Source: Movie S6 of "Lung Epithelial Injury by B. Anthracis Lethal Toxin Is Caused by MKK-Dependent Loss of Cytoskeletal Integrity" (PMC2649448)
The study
The authors treat human lung epithelial cells with lethal toxin, a protease that cleaves most MAP kinase kinases (MKKs), or with chemical inhibitors of MKK/MAPK signalling, and examine cell shape, the cytoskeleton, movement and barrier function.

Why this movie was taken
It is one of a set comparing untreated, toxin-treated and inhibitor-treated cells. Here, primary normal human bronchial epithelial cells (NHBE) on collagen-coated coverslips were incubated for 48 h with U0126 (listed at 5 µM), an inhibitor of MKK1/2, which act upstream of Erk1/2. No toxin is mentioned for this condition. Medium with growth factors was added to the whole dish just before filming. Single panel, described as bright field, 20× objective, no fluorescent marker. One image every 30 s for about 40 min; the number at top right runs from 00 to 39, consistent with minutes, although no unit is printed. Scale bar 20 µm.

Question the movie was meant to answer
How do the shape, edge and position of cells kept in the MKK1/2 inhibitor behave over time after growth factor stimulation?

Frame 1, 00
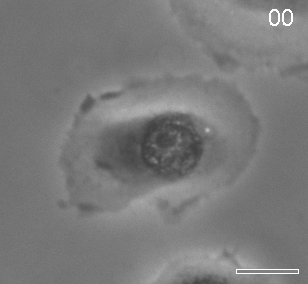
This is a human bronchial epithelial cell, nearly isolated on collagen, with parts of two neighbours in view. Such a cell spreads by polymerising branched actin under its membrane, which pushes out a thin lamellipodium. Integrin adhesions anchor that sheet to collagen, and myosin II pulls on them; where the sheet fails to adhere, it lifts and folds back as a ruffle. In other migrating cells, growth factor receptors drive this through Rac and PI3K, while the MKK1/2-Erk branch promotes actin assembly and adhesion turnover (PMC9573968). After 48 h, U0126 should be holding that branch down, though no Erk readout is shown, so the fresh growth factors test what the edge can still do without it.

The cell is well spread, roughly 60 by 45 µm. Its thick centre holds a round nucleus about 20 µm across, with a probable nucleolus and bright granules, probably vesicles or other organelles, in and around its outline. Thicker cytoplasm extends to one side, and a thin lamella surrounds most of the body. The lamella shows no single dominant front, so the cell has no obvious direction of travel. Short dense patches along its margin are probably ruffles or folded membrane, suggesting that the edge retains actin activity, but one frame cannot show whether they move.

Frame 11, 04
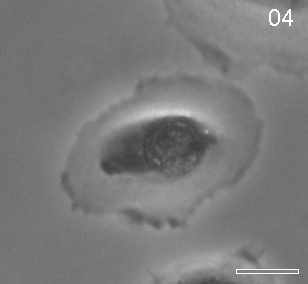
The cell remodels its edge quickly without travelling, so 48 h in U0126 has not stopped protrusion, retraction or ruffling. On one flank, a thin lobe pushes out about 6 µm over some three minutes, folding along its rim as it goes, then partly draws back as the sheet beside it fills the former indentation. On the opposite flank, the margin withdraws several micrometres, leaving a step beside lamella that holds its ground. The earlier dense patches disappear as others arise elsewhere, confirming that most are short-lived ruffles. Actin assembly, probably Rac-driven, continues here, but its sites shift around the margin and largely cancel out. The nucleus barely moves relative to the cell outline.

Meanwhile, the thick cell body becomes denser and more sharply bounded, with a dark tip at each end, and narrows by about 2 µm across the nucleus. Actomyosin contraction may be gathering it into a taller mound. Specks on the substrate keep their contrast, so a focus change alone is an unlikely explanation. Both neighbours also ruffle. Without an untreated comparison, the growth factors' contribution remains unknown.

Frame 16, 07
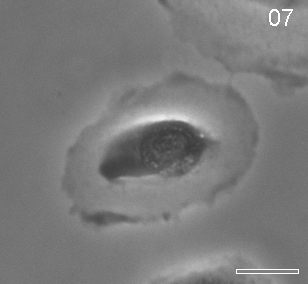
The actin machinery now shows sideways travel: ruffles run along the margin instead of driving the whole edge outward. In the isolated cell, the separate folds on its lower flank merge into one dense ridge, which shifts about 15 µm along the edge in some two and a half minutes, or roughly 6 µm per minute. The upper neighbour's ruffle travels even farther along its own border. Probably actin assembly spreads to adjoining membrane as the older part disassembles, though a fold sliding along poorly attached lamella would look similar. This refines the earlier note: some patches move along the edge rather than vanish and re-form.

At its upper shoulder, the cell gains a narrow link with that neighbour, perhaps an early contact; whether cadherins join them is unknown. On its upper flank, the step disappears as its corner withdraws and thin sheet fills in beside it. The cell body's lower border sharpens further and draws in, so the body narrows by another 2 µm across the nucleus. The nucleus shifts only about a micrometre, so the cell still makes little net progress.

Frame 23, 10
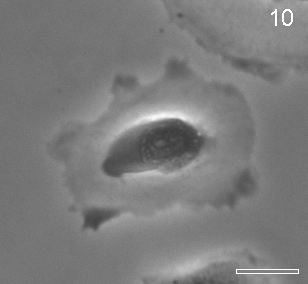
The cell now concentrates protrusion at several separate sites, turning its nearly smooth oval margin scalloped. Three lobes push out about 4-6 µm along the upper and far flanks, mostly in the last two minutes, while the sheet near the former lower notch advances and thickens. Their dense tips suggest that actin keeps assembling while poorly attached membrane folds upward. Between sites, the margin stays concave, and part of the lower edge draws in 2-3 µm, probably under actomyosin tension. Protrusion points several ways at once, so the nucleus barely moves. Missing Erk input might impair coordination among these sites, but this movie alone cannot show that.

The lower ridge stops travelling: it shortens, darkens and pushes a pointed tip 3-4 µm outward while the neighbouring edge retracts. Membrane that was moving along the margin therefore piles up in one place, perhaps because an adhesion now holds it.

The cell centre keeps narrowing across the nucleus, and its bright halo strengthens, suggesting that it rounds up.

The link with the upper neighbour disappears early, leaving a clear gap, so the possible contact noted earlier did not mature. That neighbour keeps sending ruffles along its border.

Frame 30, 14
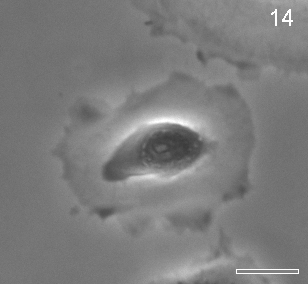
The cell reverses its protrusion pattern: the lobes that made it scalloped mostly collapse, and new sheet emerges where the margin was concave. Along the upper flank, the lobes withdraw about 3 µm or more. A ruffle on the far-side lobe travels roughly 10 µm along the margin into the neighbouring hollow, where fresh lamella follows; its blurred shape suggests membrane lifted off the collagen. Two lobes also push about 6 µm from the lower edge, mainly in the last two to three minutes. Actin assembly probably fades at old sites, while sites compete for actin, Rac activators or membrane.

The pointed lower patch shrinks and draws inward about 4 µm, so if an adhesion anchored it, it was temporary. The cell body slims on its non-nuclear side, probably through contraction or cytoplasm spreading into lamella, yet the nucleus makes no clear progress.

The lower neighbour extends a narrow process toward the cell without clear contact, showing that it too can still protrude in U0126.

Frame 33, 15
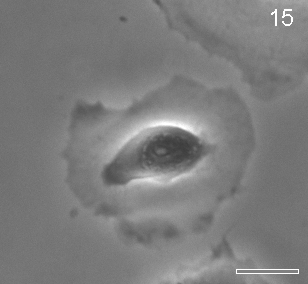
The cell turns one folded protrusion into a flatter sheet and rebuilds its lower edge. On the upper far flank, the blurred ruffle gives way within about 30 s to a sharp-edged lobe with two small points. This supports the idea that the membrane was lifted and has now come down, and the points may be early adhesions or actin bundles. Just below, the margin draws in about 3 µm, so gain and loss sit side by side.

Along the lower edge, ruffled membrane fills the cleft between the two lobes and a new gap opens within the nearer lobe, leaving a broad lobe and a small remnant. The pointed patch fades further. The nucleus keeps its place: its apparent 1 µm shift matches the drift of nearby specks.

The upper neighbour pulls back part of its border while extending a lobe about 7 µm farther along, without clear contact. The lower neighbour's process shortens and thickens, leaving a faint strand, perhaps a retraction fibre.

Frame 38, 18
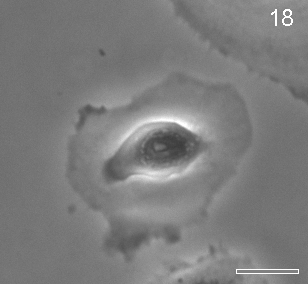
The cell fails to hold the lamella it gained in its upper far lobe and shifts its strongest protrusion to the lower edge. The lobe's broad sheet condenses into a thin, dense, jagged crest as its outer side draws in 2-3 µm. If the membrane had settled onto collagen, as proposed earlier, its adhesion was too weak or brief to support advance. Actin crosslinking and contraction could compact the crest; folded membrane could look similar.

Along the lower edge, the ridge first fills out, then pushes about 5-6 µm outward and sideways, mostly in the last minute and a half. Its dark, blurred tip suggests lifted membrane, and its outer border already notches. Beside it, the small remnant lobe is lost and the adjoining flank withdraws several micrometres, leaving a smooth, concave edge, probably under tension. The nucleus shows only the drift shared by nearby specks.

The upper neighbour draws back as its ruffle runs along the border, and the lower neighbour's process collapses, so neither approach becomes contact.

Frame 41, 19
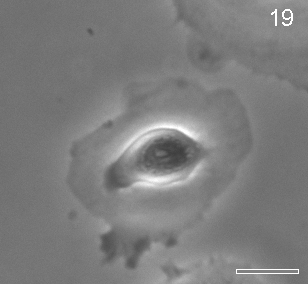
The cell trades one protrusion for another along its upper flank. The jagged crest on its far lobe shrinks to a small dense remnant as that corner draws in about 4-5 µm, leaving a taut, nearly straight margin. The steady withdrawal suggests that contraction and actin disassembly outpace assembly there. Next to it, thin sheet pushes out about 5 µm from the formerly concave flank, mostly in the last minute. This fits the alternation proposed earlier, but cannot show that the two sites compete for actin or membrane.

The lower ridge makes almost no further advance: it breaks into sharper, dense clumps separated by clefts, probably as its lifted membrane folds and compacts. The nucleus again shifts only with nearby attached specks, so turnover of the edge still produces no travel.

The upper neighbour swells out a blurred, rounded lobe 7-8 µm toward the cell, mostly within the last minute. Its softness suggests raised membrane, a ruffle or perhaps a bleb, and a gap of about 5 µm remains, so the cells do not touch.

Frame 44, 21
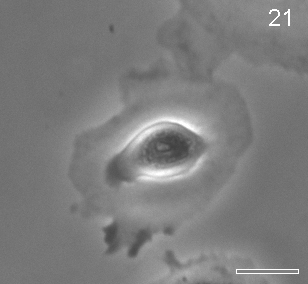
The upper neighbour closes the gap and reaches the isolated cell. Its lobe advances about 5 µm in roughly a minute, then meets or slightly overlaps the cell's upper margin along about 10 µm for at least the last half minute. The cell's own edge there hardly moves, so the neighbour does most of the reaching. As the lobe flattens into thin sheet and swells sideways by nearly 10 µm, a fold appears within it; this favours actin-driven lamella over the bleb considered earlier. The contact is broader than the first link, but whether cadherins join the membranes cannot be seen.

Next to the contact, the cell's thin sheet gathers into a dense ruffle about 13 µm long, probably as its membrane lifts and folds. The far-lobe crest fades to almost nothing, while new lamella pushes out 3-4 µm on the lower far flank. The lower clumps and nucleus move only with the shared drift, so the cell still does not travel.

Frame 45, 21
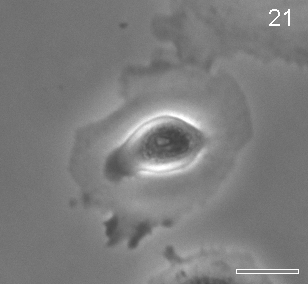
The two cells stay in contact through this brief interval, but membrane on both sides keeps being remodelled, so contact has not yet visibly quieted the edges. The neighbour still meets or overlaps the cell's upper margin along about 10 µm, while its free side lobe reaches another 1-2 µm sideways and grows denser. Beside the contact, the cell's ruffle thins at its outer end as its densest part moves several micrometres toward the neighbour. Probably actin assembly spreads along the margin, though sliding folded membrane could look similar.

A small new ruffle condenses on the cell's lower far flank, whereas the lower clumps barely change. The dark, non-nuclear tip of the cell body rounds up, perhaps through contraction or a slight focus change. The nucleus, attached specks and lower neighbour all shift about 2 µm together, so this is stage drift, not migration.

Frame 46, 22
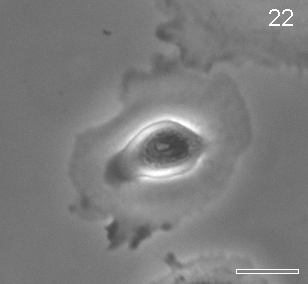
The cell keeps remodelling its edge while in contact with the upper neighbour. On the lower far flank, thin lamella advances about 3 µm into the hollow beside the dense clumps, probably through fresh actin assembly near the small ruffle that formed there. The clumps barely change, so this protrusion builds next to the folded membrane rather than reviving it.

Near the contact, the cell's long ruffle splits into an outer fold and a denser patch, which moves 1-2 µm toward the neighbour and takes over the faint sheet ahead of it. This extends the ruffle's earlier sideways travel, although folding membrane could still mimic spreading actin assembly. The neighbour's side lobe draws back about 1 µm and curls into a dense hook, probably because its sheet was poorly attached. The cells still meet or overlap along roughly 10 µm, without visible quieting nearby.

The nucleus shifts about 1.5 µm only with the surrounding field, so local protrusion still produces no travel.

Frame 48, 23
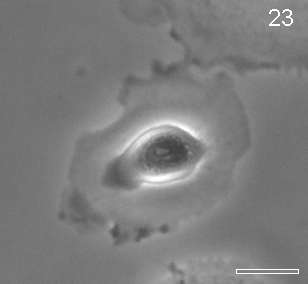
The cell moves its active site from the old lower clumps to the lower far flank. There, new lamella pushes out another 3-4 µm within about a minute and thickens into a broad, blurred patch. Its front meets a small particle on the substrate and carries it outward by about 3 µm, so the sheet, or flow along it, can transport a loosely held object. Actin assembly probably outpaces firm adhesion, so some of the membrane lifts into a ruffle. Alongside, the clumps shrink and draw in about 3 µm toward the cell body, consistent with actin disassembly, contraction or reabsorption of folded membrane. The near-simultaneous gain and loss again fits competition between sites without proving it.

The upper neighbour also redirects itself. Its hooked lobe collapses by about 3 µm while a broad, thin lobe grows farther along the same side. Its border near the cell condenses into a dense ridge, and a pale seam now separates much of it from the cell; optical halo may exaggerate the seam. The contact therefore seems to be narrowing, with no visible sign of a stable junction. The nucleus holds its place once drift is removed, so the cell still goes nowhere.

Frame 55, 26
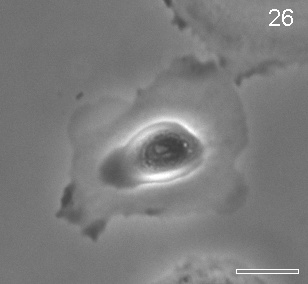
The cell again replaces failing protrusions with new ones. On the lower far flank, the blurred patch first swells outward for about a minute, then condenses into two dense, pointed clumps separated by a cleft. This supports the earlier reading of poorly attached membrane that lifts, folds and compacts. The older lower clumps draw in about 6 µm and dwindle to a thin ridge, leaving a nearly straight edge, probably under actomyosin tension.

In the last minute and a half, thin sheet pushes out about 7 µm into the hollow of the upper far flank, while a rounded, blurred lobe emerges on the opposite lower flank. Actin assembly thus restarts at well-separated sites, and the nucleus stays put.

The upper neighbour's free lobe darkens and collapses, and its side border draws back as the cell's ruffle shifts roughly 10 µm toward it. The cells still touch or overlap at the cell's shoulder, with dense folds there, so the contact has not been lost as the narrowing suggested, but it shows no sign of settling into a junction.

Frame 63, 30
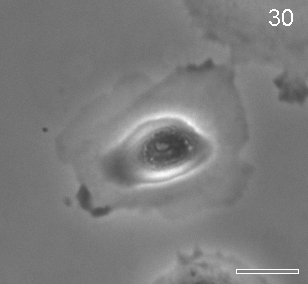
The cell dismantles its lower far protrusion while spreading thin lamella along the upper far flank. The two pointed clumps shrink into compact beads and draw in about 4-6 µm, fastest in the last minute or so. This fits folded membrane being reabsorbed under actomyosin tension. The substrate particle that the earlier lamella carried outward is uncovered again, then follows the withdrawing clump inward by about 3 µm. The retracting edge therefore probably still holds it and pulls, so this membrane transmits some force despite its poor anchorage. Meanwhile, the upper far sheet widens sideways and advances about 4-5 µm without folding into a dense ruffle, so its adhesion may be better for now. The blurred lobe opposite flattens, and faint new sheet appears along the lower edge.

The nuclear end of the cell body tapers outward by about 3 µm, while the other tip fades, suggesting cytoplasm redistributes; yet the nucleus stays put.

The upper neighbour withdraws much of its facing border and pushes a ruffling lobe elsewhere. The cell's ruffle condenses into a jagged crest beside the gap, leaving a narrow link at its shoulder. Contact is weakening again, without evidence of a mature junction.

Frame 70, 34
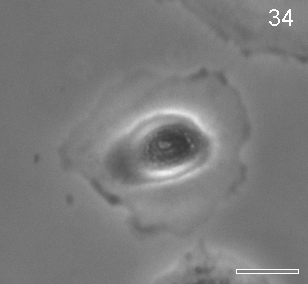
The cell now spreads broadly along its lower edge, while its contact with the upper neighbour fails. The faint sheet noted earlier widens and advances about 6-7 µm, mostly in the first two minutes, then slows as one corner thickens into a dense, curved ruffle. Probably actin assembly continues there while poorly attached membrane starts to lift. Beside it, the two beads draw in about 5 µm and merge into a thin strip, consistent with continued reabsorption of folded membrane; the substrate particle no longer follows, so the edge has let go of it. The blurred flank lobe also withdraws, whereas the upper far sheet persists and fills toward the crest, supporting better adhesion there.

The upper neighbour pulls back its dark lobe by more than 10 µm, and the narrow link fades away near the end as the cell's shoulder rounds off. The cells had touched or overlapped for about 13 minutes, yet this contact left no visible stable junction. The tapered nuclear end rounds again, the halo around the cell centre weakens, and the body widens by about 1 µm across the nucleus, suggesting that the centre begins to flatten. The nucleus makes no clear progress.

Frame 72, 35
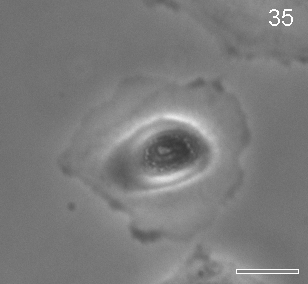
The cell stops gaining ground along its lower edge and folds the new sheet at one corner. There, the curved ruffle thickens into a dense ridge, mostly within the first half minute, while the margin barely advances once drift is allowed for. This supports the idea that actin assembly continues where adhesion is too weak to hold the membrane down. The strip beside it thins further as its folded membrane is probably reabsorbed, and the far corner condenses into a small dense point. The upper far sheet holds its ground but gains a faint fold and a shallow notch, so its better adhesion may be starting to fail.

The crest draws in about 1 µm, and the upper neighbour ruffles without renewing contact. The lower neighbour's process broadens near the cell, leaving a narrow gap.

The nucleus follows the field drift.

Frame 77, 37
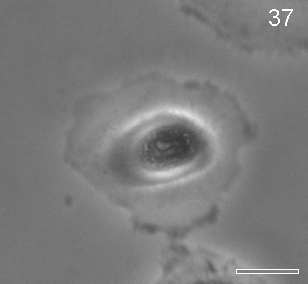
The cell shifts its protrusion back to the upper far flank, where thin sheet advances about 5 µm into the formerly straight margin. Meanwhile, the dense far corner and the folded strip beside it soften and draw in by about 2 µm, so the pointed end becomes a broad, rounded front. The sheet stays thin while it advances, so the fold and notch did not signal adhesion failure, as suggested earlier.

Along the lower edge, a second dense ruffle condenses within about a minute on the side nearer the nucleus, while the older ridge thins. The margin there retreats slightly, so membrane is probably lifting and folding rather than spreading.

The lower neighbour's point collapses, then its border pushes out again several micrometres to one side and appears to meet the cell's ruffled edge through a narrow bridge in the last half minute. Overlap would look the same, and no junction is visible. The upper neighbour withdraws several micrometres. The nucleus moves only with the field drift.

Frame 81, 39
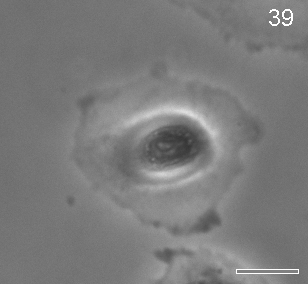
The cell loses its newest ground on the far side and folds other parts of its edge. The far margin draws in about 2-3 µm, and a dense fold inside the upper far sheet gathers into a compact corner patch. That sheet's apparently better adhesion was therefore local or temporary at best, contrary to my earlier readings. A small blurred lobe emerges about 3 µm from the upper margin, mostly in the last minute, while a side lobe swells by 1-2 µm. Along the lower edge, the ruffle nearer the nucleus thickens into a dense wedge as the older ridge thins, probably because actin-driven membrane lifts without adhering firmly.

The bridge to the lower neighbour breaks within about a minute, leaving a 4-5 µm gap and no visible stable junction. The neighbour's border then condenses into a dense sideways ruffle.

The nucleus lies within about 2 µm of its starting place. After about 40 minutes in U0126, the cell still remodels its edge vigorously without clear travel. By this time an untreated cell in the study's Movie S3 has withdrawn one flank, become a crescent and moved its nucleus about 10 µm. That fits a role for MKK1/2-Erk signalling in polarising, but it compares one cell with one cell.

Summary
This human bronchial epithelial cell spreads on collagen by probable Rac-driven actin assembly under its membrane, integrin anchorage and myosin pull. After 48 h in U0126, which should block MKK1/2-Erk signalling, these processes still run, but their effects largely cancel out. From 00 to 04 the edge protrudes and withdraws within minutes. By 07 ruffles travel sideways, one at about 6 µm per minute, and from 10 to 14 lobes appear, collapse and are replaced in neighbouring hollows. Between 15 and 26 the strongest activity moves among the upper far, lower and lower far margins, often ending in dense, folded membrane, probably where adhesion is weak. Around 23 the lower far lamella carries a substrate particle outward; the particle moves back inward as that edge retracts by 30. The upper neighbour touches or overlaps the cell from about 21 until the link is lost by 34. A possible bridge to the lower neighbour, seen near 37, is gone by 39. The cell centre narrows until about 18-21 and partly widens again after about 28. From 34 to 39 the lower sheet folds and the far margin retreats.

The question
The movie answers this partly. The cell stays broadly spread and unpolarised, with no lasting front or tail (00, 14, 21, 30, 39). Its edge remains highly active: the scalloped margin at 10–14, the lower clumps at 21, the beads at 30 and the wedge at 39 lie at different sites, and most gains are lost within minutes. Its nucleus ends within about 2 µm of its start. An untreated cell in Movie S3 loses its dense ruffles within about 5 min, keeps a thin, flat margin, then withdraws one flank from about 24 and moves its nucleus about 10 µm by 40. Another untreated cell (Movie S1) polarises only after about an hour, so lack of travel in 40 min is weak evidence; dense folding is the clearer difference. Toxin-treated and p38-inhibited cells (Movies S4, S7) fold their edges too, so folding is not specific to U0126. One cell per movie, no Erk readout and filming that began after the growth factors limit the inference.

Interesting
1. New lamella often appears beside, or soon after, a collapsing protrusion (14, 19, 23, 26). Sites may compete for Rac activators, actin or membrane tension. The alternation is fairly clear; its cause is a guess. Edge-velocity maps with a Rac biosensor, tension measurements and local Rac photoactivation could test it.

2. The cell body narrows across the nucleus from about 22 to 14 µm between 00 and 18 while its halo brightens, then widens to about 17 µm by 39 as the halo weakens. The centre probably rounds up, then partly flattens; contraction prompted by the medium change is one possible cause. Distant substrate specks keep their contrast, so focus alone is unlikely. Confidence is moderate for the shape change, low for its cause. Confocal stacks of labelled nuclei, myosin inhibition and medium without growth factors could test this.

3. Contacts with both neighbours fail, after about 13 min (21–34) and within about 2 min (37–39). Weak cadherin engagement or contact repulsion could explain this, or the membranes may only overlap. The separation is clear, the mechanism unknown. E-cadherin and membrane imaging, with and without U0126, could distinguish them.

